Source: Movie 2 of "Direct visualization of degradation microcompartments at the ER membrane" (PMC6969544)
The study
The authors use cryo-electron tomography and live fluorescence microscopy to study where the protein-degrading machinery, including 26S proteasomes, sits inside cells of the green alga Chlamydomonas reinhardtii.

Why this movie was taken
It is part of the live-cell description of proteasome distribution over time. Cells are the small-celled mat3-4 strain expressing the proteasome subunit Rpn11 fused to mVenus, with no drug treatment described. Greyscale shows Rpn11-mVenus only; brighter means more tagged proteasome. Each image is a maximum-intensity projection of selected slices from a deconvolved widefield Z-stack (20 slices, 0.4 µm apart), so depth is lost. Stacks were taken once per minute for 14 min (15 time points). Letters at top left label separate time series; A opens the file and F closes it, so they seem to play one after another, probably about 15 time points each. Small yellow and large red arrowheads were added by the authors to point at spots of interest. Photobleaching is significant. No clock or scale bar is visible in the frames seen.

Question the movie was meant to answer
How does the distribution of proteasome signal within a living cell behave over several minutes?

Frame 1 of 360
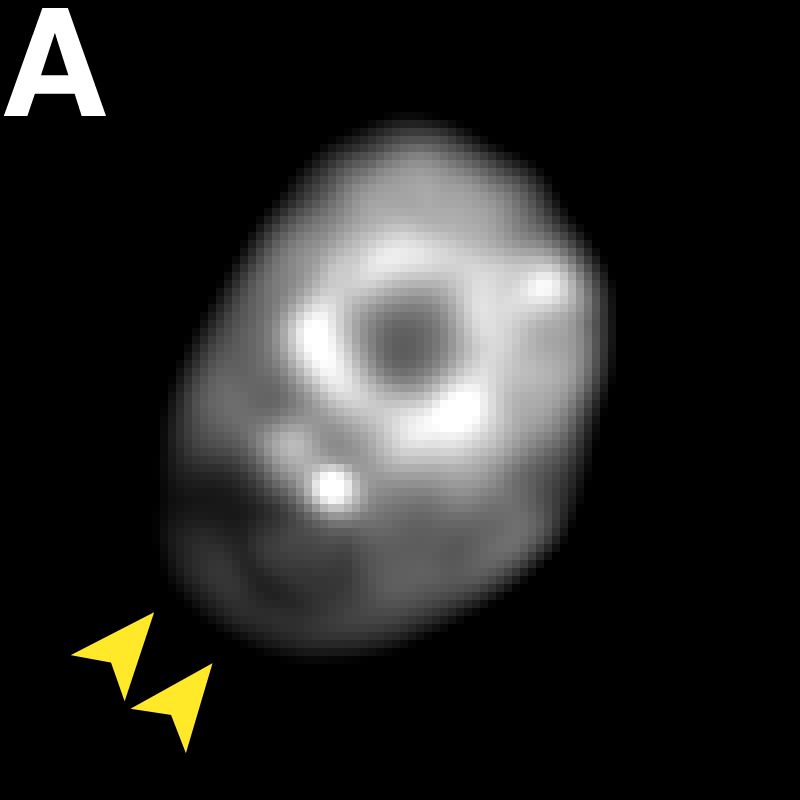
This is a single *Chlamydomonas* cell whose 26S proteasomes carry Rpn11-mVenus. Rpn11 is the lid deubiquitinase that strips ubiquitin from substrates as they are threaded into the proteolytic core, so the signal reports where the degradation machinery is, not how active it is. Proteasomes work in both nucleus and cytosol. Cryo-tomography in this alga has found them tethered at nuclear pores and, in this study, crowded with Cdc48 in ribosome-free patches at the ER membrane, where misfolded proteins extracted from the ER are probably degraded.

At the start, proteasomes are strongly enriched in the nucleus, forming an uneven bright shell around a dark core that is most likely the nucleolus, which largely excludes them. The brightest patches of the shell could be nucleoplasmic or envelope-associated; the projection cannot separate these. A weaker diffuse pool fills the cytosol, and the dimmest region, at one end of the cell, is probably mostly chloroplast. Outside the nucleus, proteasomes also concentrate in compact foci: a bright one with a fainter neighbour on the arrowheads' side, and another near the opposite cell edge. These are candidate ER degradation centres, though no ER marker confirms it. The time series will test whether such foci persist, move, merge or disperse over minutes.

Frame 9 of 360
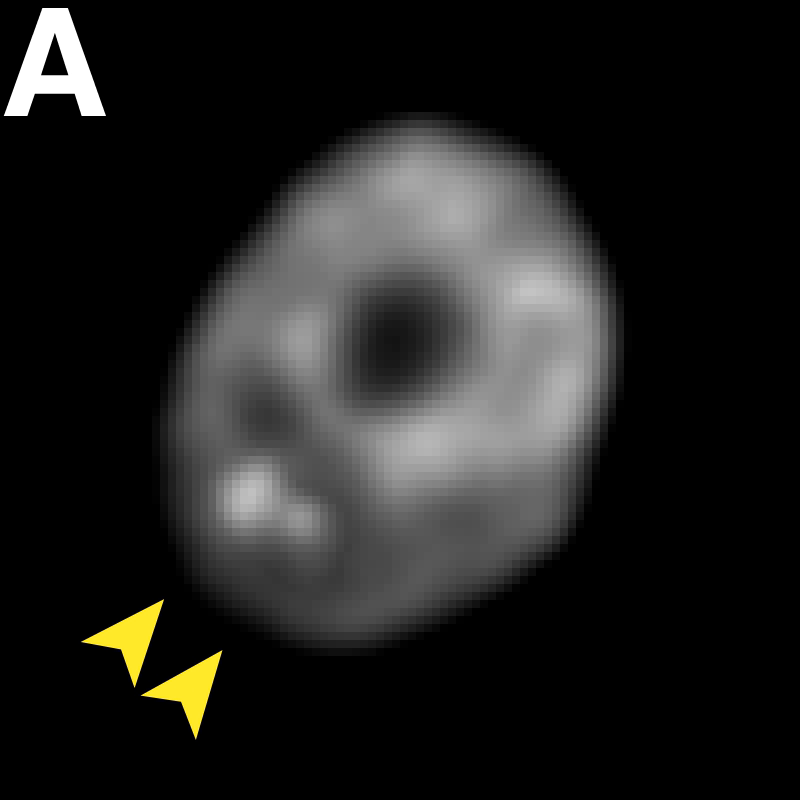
The two foci on the arrowheads' side behave as persistent, separate assemblies. Over the first two one-minute steps, they shift together toward the nearby cell edge by about a tenth of the cell's length. They keep nearly the same spacing, but the pair turns by roughly 20 to 30 degrees, mostly in the first minute, while the cell outline stays put. This suggests that both are attached to, or crowded around, the same moving structure, perhaps ER; simple drift of the whole region would not turn the pair, although tilting in depth could add to it.

Their relative brightness changes steadily: the initially fainter focus catches up, then outshines its neighbour. As bleaching should dim both similarly, proteasomes may be redistributing among the foci and cytosol, or the foci may have shifted in depth. The focus near the opposite edge becomes broader and less distinct.

The nuclear shell fades far more than the cytosol, leaving little enrichment. Bleaching alone does not easily explain that, so a changed focal plane is likely, and nuclear export cannot be inferred. Next to the nucleus, a second proteasome-poor area appears, possibly a vacuole or chloroplast lobe.

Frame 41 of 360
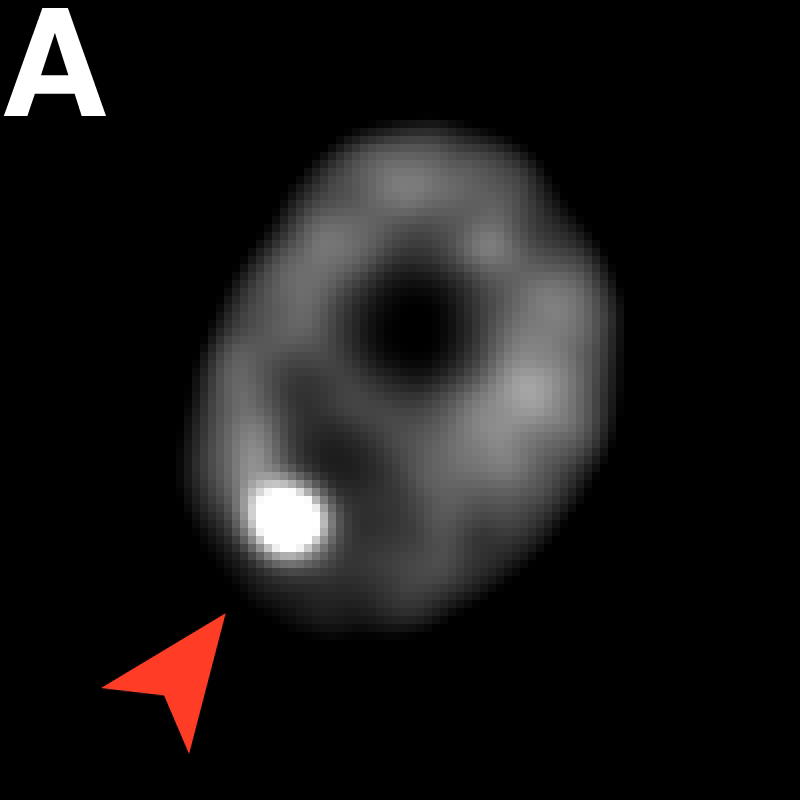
The two proteasome foci draw together and become one assembly over about eight minutes, in what is probably a fusion. They first dim, then approach and brighten. Four minutes into this stretch they lie so close that they look almost like one body, yet a minute later two lobes are distinct again and remain so for another minute. Only then do they unite, first slightly lopsided and a minute later as one round, intense focus. A lingering, partly reversible pairing followed by quick rounding suggests a membrane-free, liquid-like cluster held apart for a time, though overlap in depth could also hide two separate bodies.

The pair's signal rises well before it unites, while the rest of the cell fades, so proteasomes are probably being recruited or packed more densely, perhaps from the cytosol; a shift into focus could contribute. It rises sharply again at union, which pooling of both clusters' proteasomes in one spot would produce. The clipped peak prevents exact quantification. Gathering proteasomes at one site could speed degradation, but Rpn11-mVenus does not report activity.

A focus at the opposite edge flares and fades, so not every concentration lasts. With its bright shell gone, the dark core is less securely the nucleolus than I suggested.

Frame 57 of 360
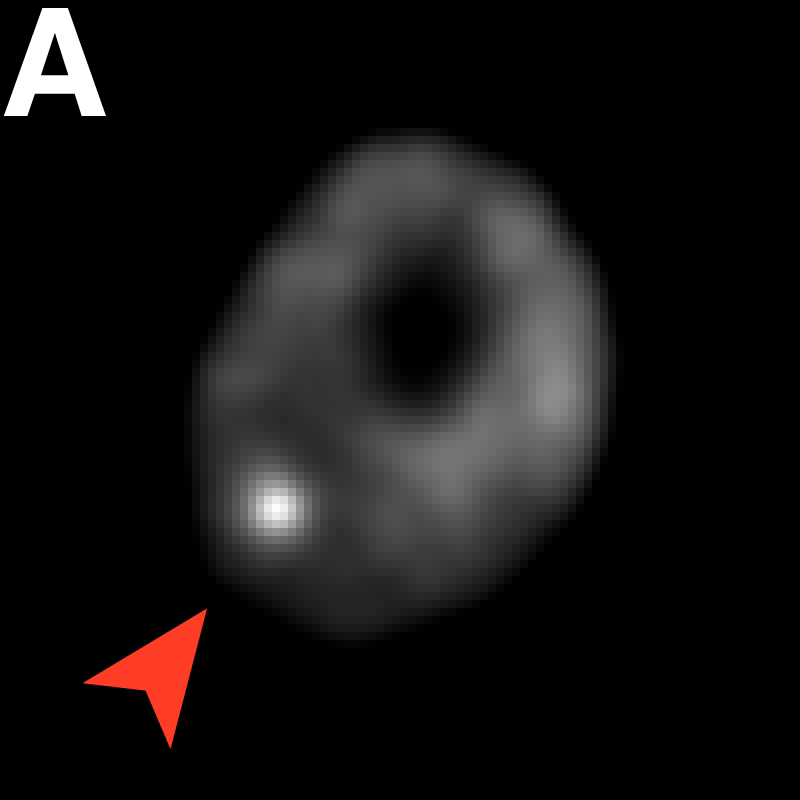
The united proteasome focus stays a single round body for about four more minutes without splitting back into two. This favours true fusion over two separate clusters briefly overlapping in depth. It also barely moves within the cell, so it is probably held at a fixed site; the ER membrane is a candidate, but it is not labelled here.

The assembly does not keep its peak signal. It dims quickly at first, roughly plateaus, then falls again in the last minute, although it remains the brightest spot. The cytosol dims less, and parts of it on the far side hold steady until the last minute, so bleaching may not be the whole cause. Proteasomes may be leaving for the cytosol, or the focus may be shifting in depth. Its apparent shrinkage largely reflects less clipping, so it need not mean a smaller cluster. The earlier brightening therefore looks temporary, not steady accumulation.

A weak concentration beside it, at the cell edge, gathers into a spot after one minute and is gone by two, while the proteasome-poor core persists.

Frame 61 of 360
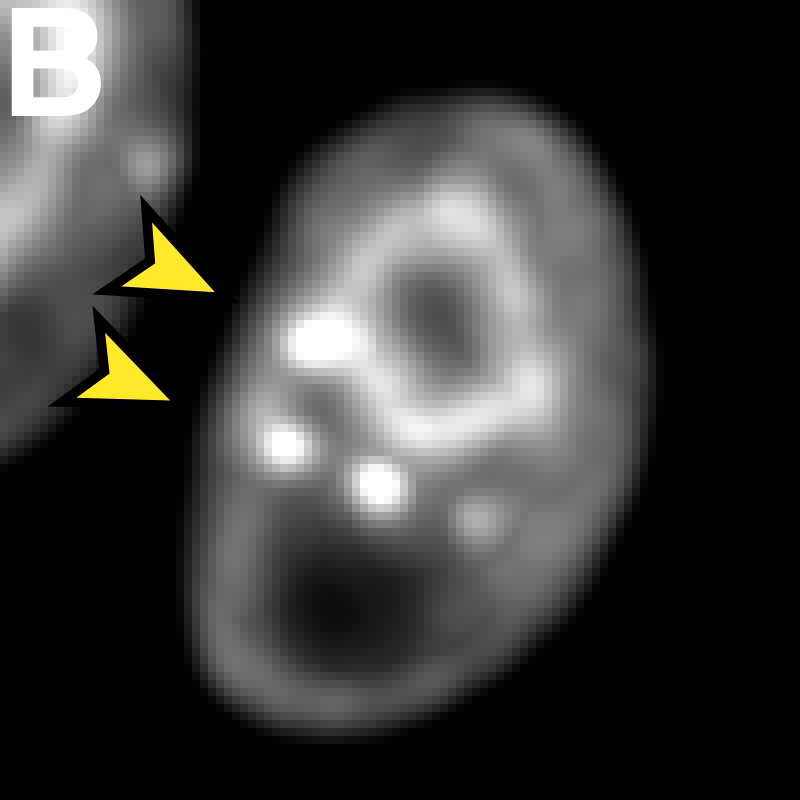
A different cell now opens series B, so its extra proteasome foci and brighter nucleus are not changes in the cell that fused its clusters, and brightness should not be compared between them.

This cell shows the same basic organisation. Proteasomes form a strong, uneven shell around a dimmer core, most likely nucleoplasm around the nucleolus, with a weaker cytosolic pool outside. A much darker area at one end is probably the chloroplast's thick base, from which cytosolic proteasomes are excluded.

Cytosolic proteasomes crowd into several foci at once: an elongated one abutting the nuclear shell, two compact ones between nucleus and dark region, and a fainter fourth nearby. Their position suits ER membrane, which is continuous with the nuclear envelope, though the projection could make the first focus only seem to touch the nucleus. A neighbouring cell also has a small peripheral focus, so such clustering is not peculiar to one cell. The arrowheads mark the nucleus-adjacent focus and the outer compact one; whether they meet remains to be seen.

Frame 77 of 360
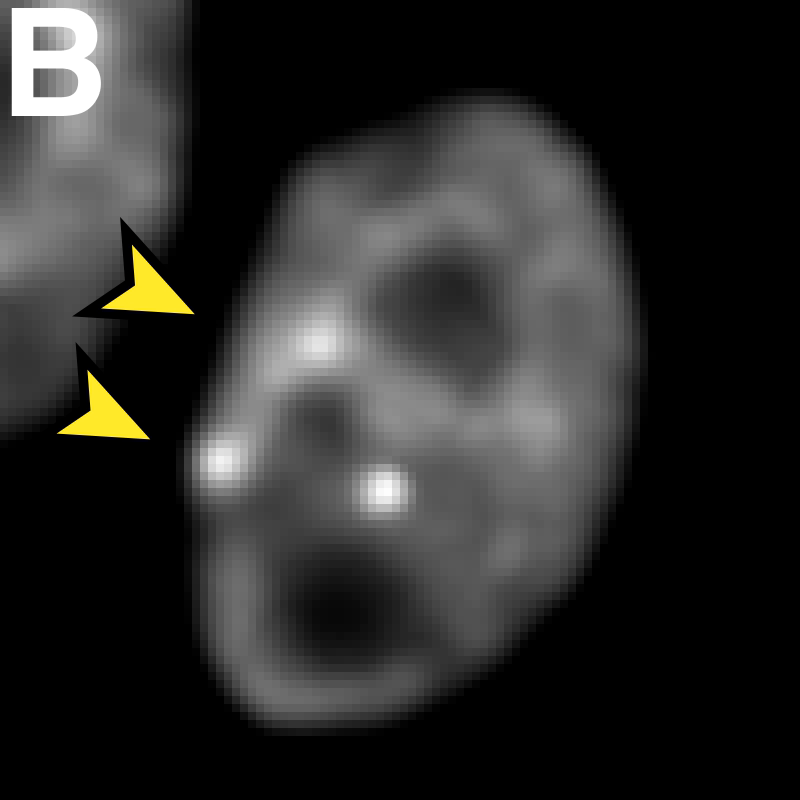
The arrowed proteasome foci in this cell separate instead of merging over about four minutes. Within the first minute the outer focus vanishes from its starting place and a much weaker one sits at the cell edge. A minute later that focus is bright again, then it stays there. Movement of one cluster through depth could explain this, but one-minute sampling cannot exclude loss of one cluster and assembly of another.

The nucleus-adjacent focus rounds up, then dims sharply over the last two minutes, while the unmarked compact focus toward the chloroplast barely moves and stays bright. Such unequal loss suggests cluster-specific release of proteasomes or a change in depth, beyond shared bleaching. A faint band now joins the arrowed foci around a rounded, proteasome-poor compartment, perhaps a vacuole; it may simply be cytosol squeezed beside it.

The nuclear shell again fades early, as in the first cell. This recurrence makes my earlier explanation of a chance focal shift less secure; an effect of imaging light is possible.

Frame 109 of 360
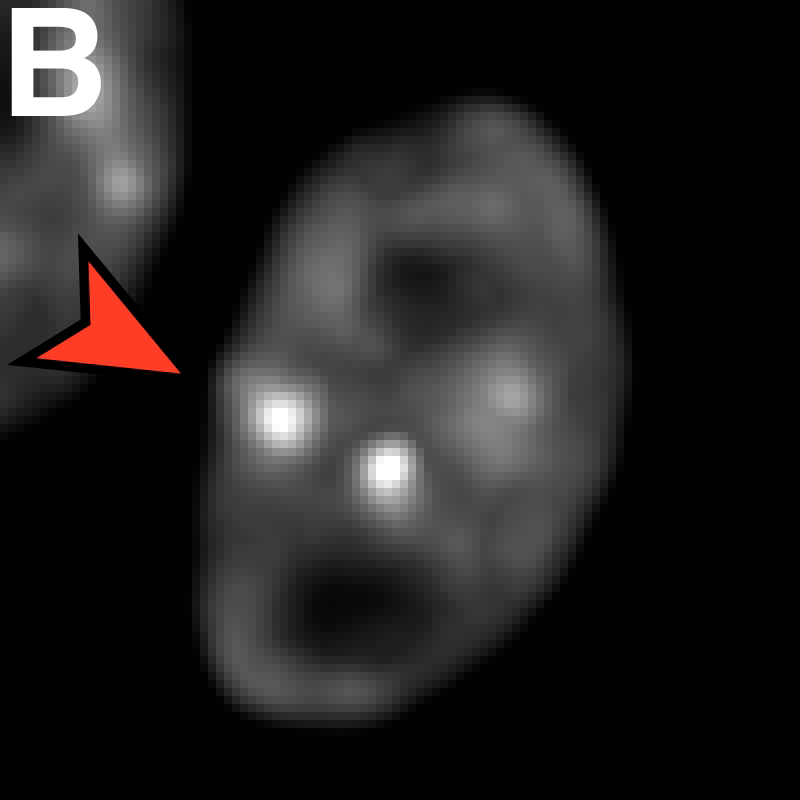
The arrowed proteasome foci do meet after all, so the separation I described was temporary. The nucleus-adjacent focus first regains its brightness, which argues that its earlier dimming was not irreversible dissolution. Within the following minute the outer focus leaves its peripheral site and the nucleus-adjacent focus shifts toward the cell edge, leaving a single lopsided body with a shoulder toward the edge. It stays lopsided for about three minutes before becoming one round, intense focus. It remains single for the last three minutes, shifting inward late on.

This repeats the first cell's sequence of pairing, then rounding, and strengthens the case for liquid-like fusion. The approach takes one sampling step, though, so loss of the outer cluster or overlap in depth remains possible.

The unmarked focus dims, then brightens without fusing, while the cytosol fades. On the nucleus's far flank, another concentration appears, brightens over about four minutes and then blurs, also without visible fusion. Brightening therefore need not result from fusion; recruitment or changing depth could act on all of them. The proteasome-poor compartment between the foci fades from view, so the foci may have moved as it shifted or shrank.

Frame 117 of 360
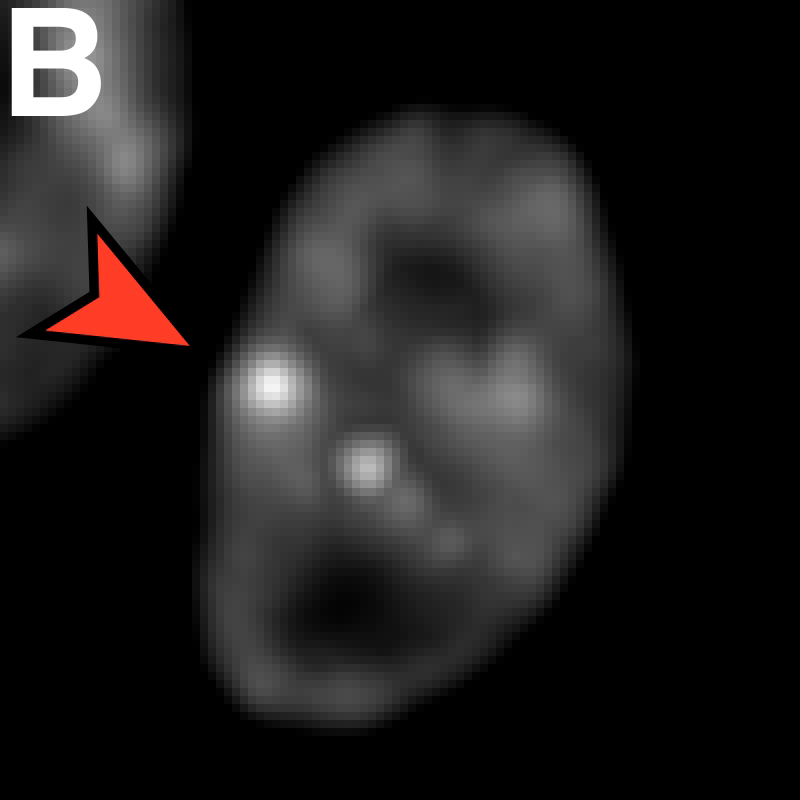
The merged proteasome focus remains one round body to what is probably the end of this series, now single for four to five minutes. That persistence strengthens the case for fusion, as in the first cell. It moves back toward the cell edge, mostly in the first minute, reversing its late inward shift, while the unmarked focus follows a different path. Cell drift alone cannot explain this; a cluster held loosely, perhaps on mobile ER, could wander this way.

The unmarked focus dims a little, then sharply in the last minute, losing much more signal than the merged one. At the same time, two faint spots become distinct in a line running from it along the chloroplast border. It may be shedding proteasomes, or small clusters may share the same membrane strand. Tilting in depth, or weaker glare revealing existing spots, is equally possible, and one time point cannot establish fragmentation. Its earlier brightening was, in any case, temporary.

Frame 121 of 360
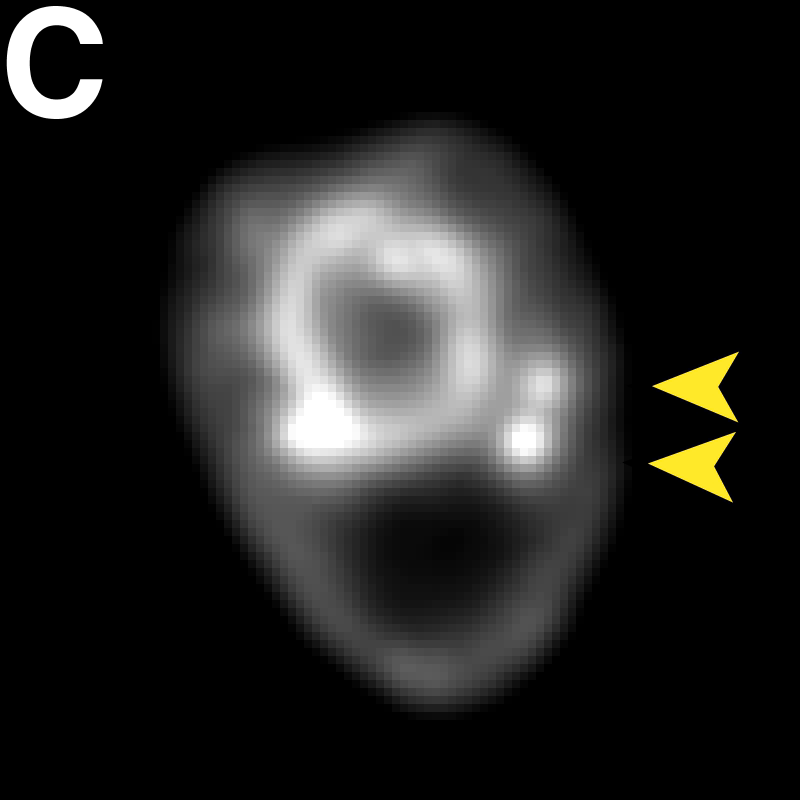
Series C opens on a third cell, so nothing here continues the merged focus of series B. This cell's proteasomes form the clearest nuclear shell yet, a nearly complete, patchy ring around a dimmer, off-centre core, which fits nucleoplasm around a nucleolus. All three cells start with this enrichment, so it is probably their normal state, and whether it fades again will test the imaging-light explanation. The proteasome-poor base is probably chloroplast, perhaps including its pyrenoid; the weak rim around it could be thin cytosol or out-of-focus haze.

The largest cluster abuts the nuclear shell on its chloroplast-facing side. It is clipped and angular, so it may comprise several foci, and the projection cannot say whether it lies inside the nucleus or on the adjoining ER. Across the cell, the two arrowed foci sit just outside the nucleus, unequal in brightness and nearly touching. They resemble the paired stage seen before fusion in the first cell, but one time point cannot distinguish approach from separation.

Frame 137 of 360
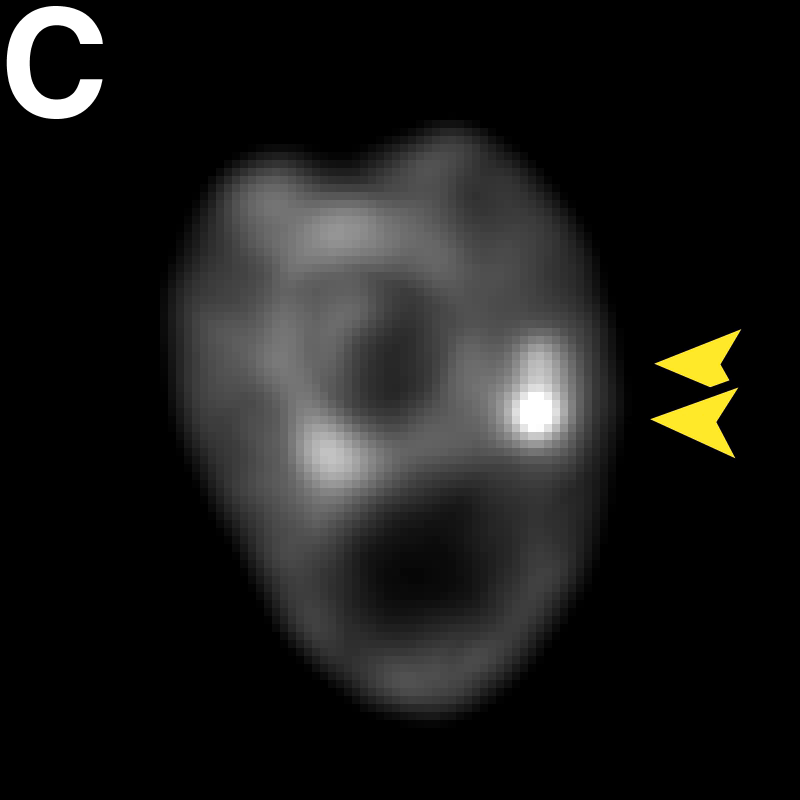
The two arrowed proteasome clusters come into contact and now form one lopsided body, a bright round end with a dimmer shoulder. They remain separately visible for about three minutes, while the smaller one brightens and then weakens. The pair first drifts slightly apart, then closes in the last minute to about its starting distance, and only now does signal fill the gap. The approach is therefore a back-and-forth wander, not a steady pull. This matches the contact stage in the other cells, but full fusion has not yet happened, and overlap in depth remains possible. The larger cluster dims and then recovers its intensity, so its proteasome content or depth fluctuates.

Across the nucleus, the angular cluster shrinks to a compact focus within a minute, blurs, then partly sharpens again, so it may be a changing group of foci or one moving in depth.

The nuclear shell fades much more than the cytosolic rim, mostly within two minutes. A third recurrence makes chance refocusing an unlikely sole cause. Imaging light may trigger a loss of nuclear enrichment, though export is unproven. A spot over the nuclear core persists for a few minutes, then largely fades.

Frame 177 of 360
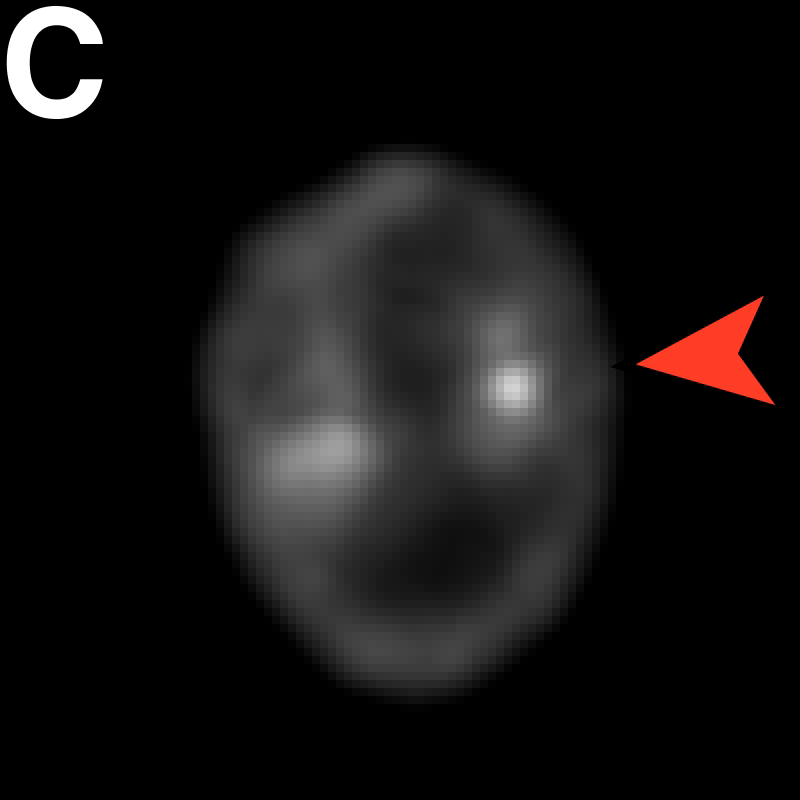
The two arrowed proteasome clusters complete what is probably a fusion, giving the third case in three cells. Within about a minute the lopsided pair becomes one oval body, and by three minutes it is round and compact. This contact, oval, round sequence is what surface tension would produce in a liquid-like cluster, although it does not prove liquidity.

The merged cluster stays together for roughly nine minutes. It dims for about five minutes after an initial plateau, through bleaching and possibly loss of proteasomes, then partly recovers for two minutes, which bleaching cannot explain and a change in depth could. It holds its place at first, then moves inward over the last few minutes. Near the end a lobe forms on its apical side, and a minute later a faint separate spot lies there. A similar faint patch near the nucleus was visible several minutes earlier, so this may be a passing neighbour, although budding is not excluded.

The cluster across the nucleus first flares into a compact bright focus at two minutes, nearly disappears, and finally reappears as a broad patch. Its final brightening, against general fading, could mean recruitment. However, the cell's outline changes over the same late minutes, losing its apical notch, so rolling of the cell is equally plausible. Nuclear enrichment does not return.

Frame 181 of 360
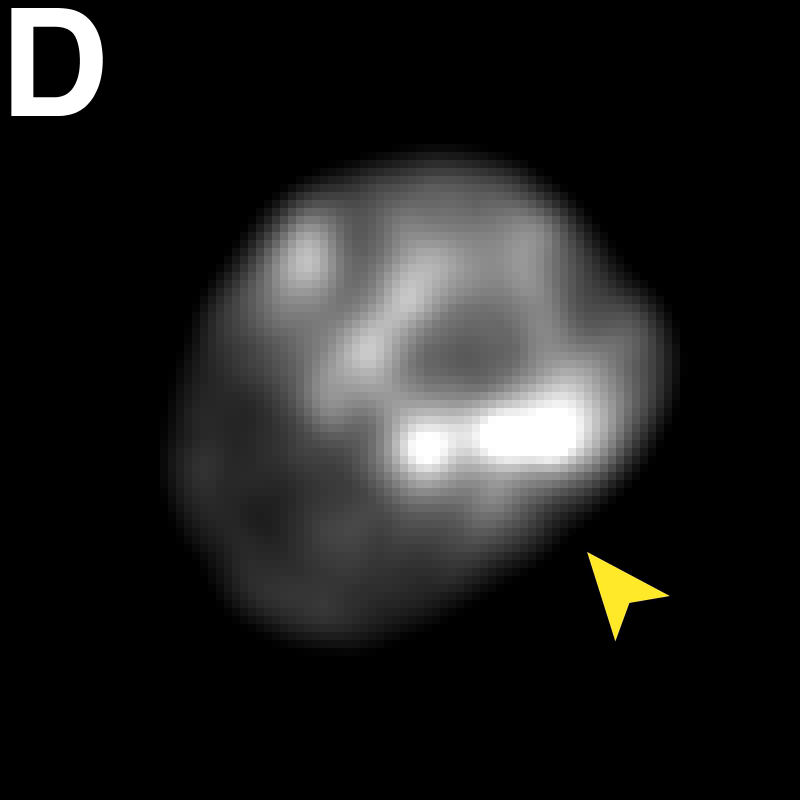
Series D opens on a fourth cell, so its bright clusters did not grow out of the fading ones in series C. Proteasomes again surround a dimmer, rounded core, most likely the nucleolus within the nucleus. This shell is patchier than in the third cell, strongest as a beaded band on its chloroplast-facing side. The large proteasome-poor end is probably chloroplast.

The strongest concentrations line one flank of the nucleus: an elongated, clipped body marked by the arrowhead and a compact focus beside it, with a weaker bridge of signal between them. A liquid-like cluster left alone should round up, so the elongated body may be two clusters touching, one recently fused, or one stretched along a membrane; clipping could hide a gap. Their alignment fits the outer nuclear envelope or adjoining ER, though the projection cannot exclude a nucleoplasmic position. A separate, dimmer focus lies near the opposite cell edge. One time point cannot show whether the elongated body is joining or dividing.

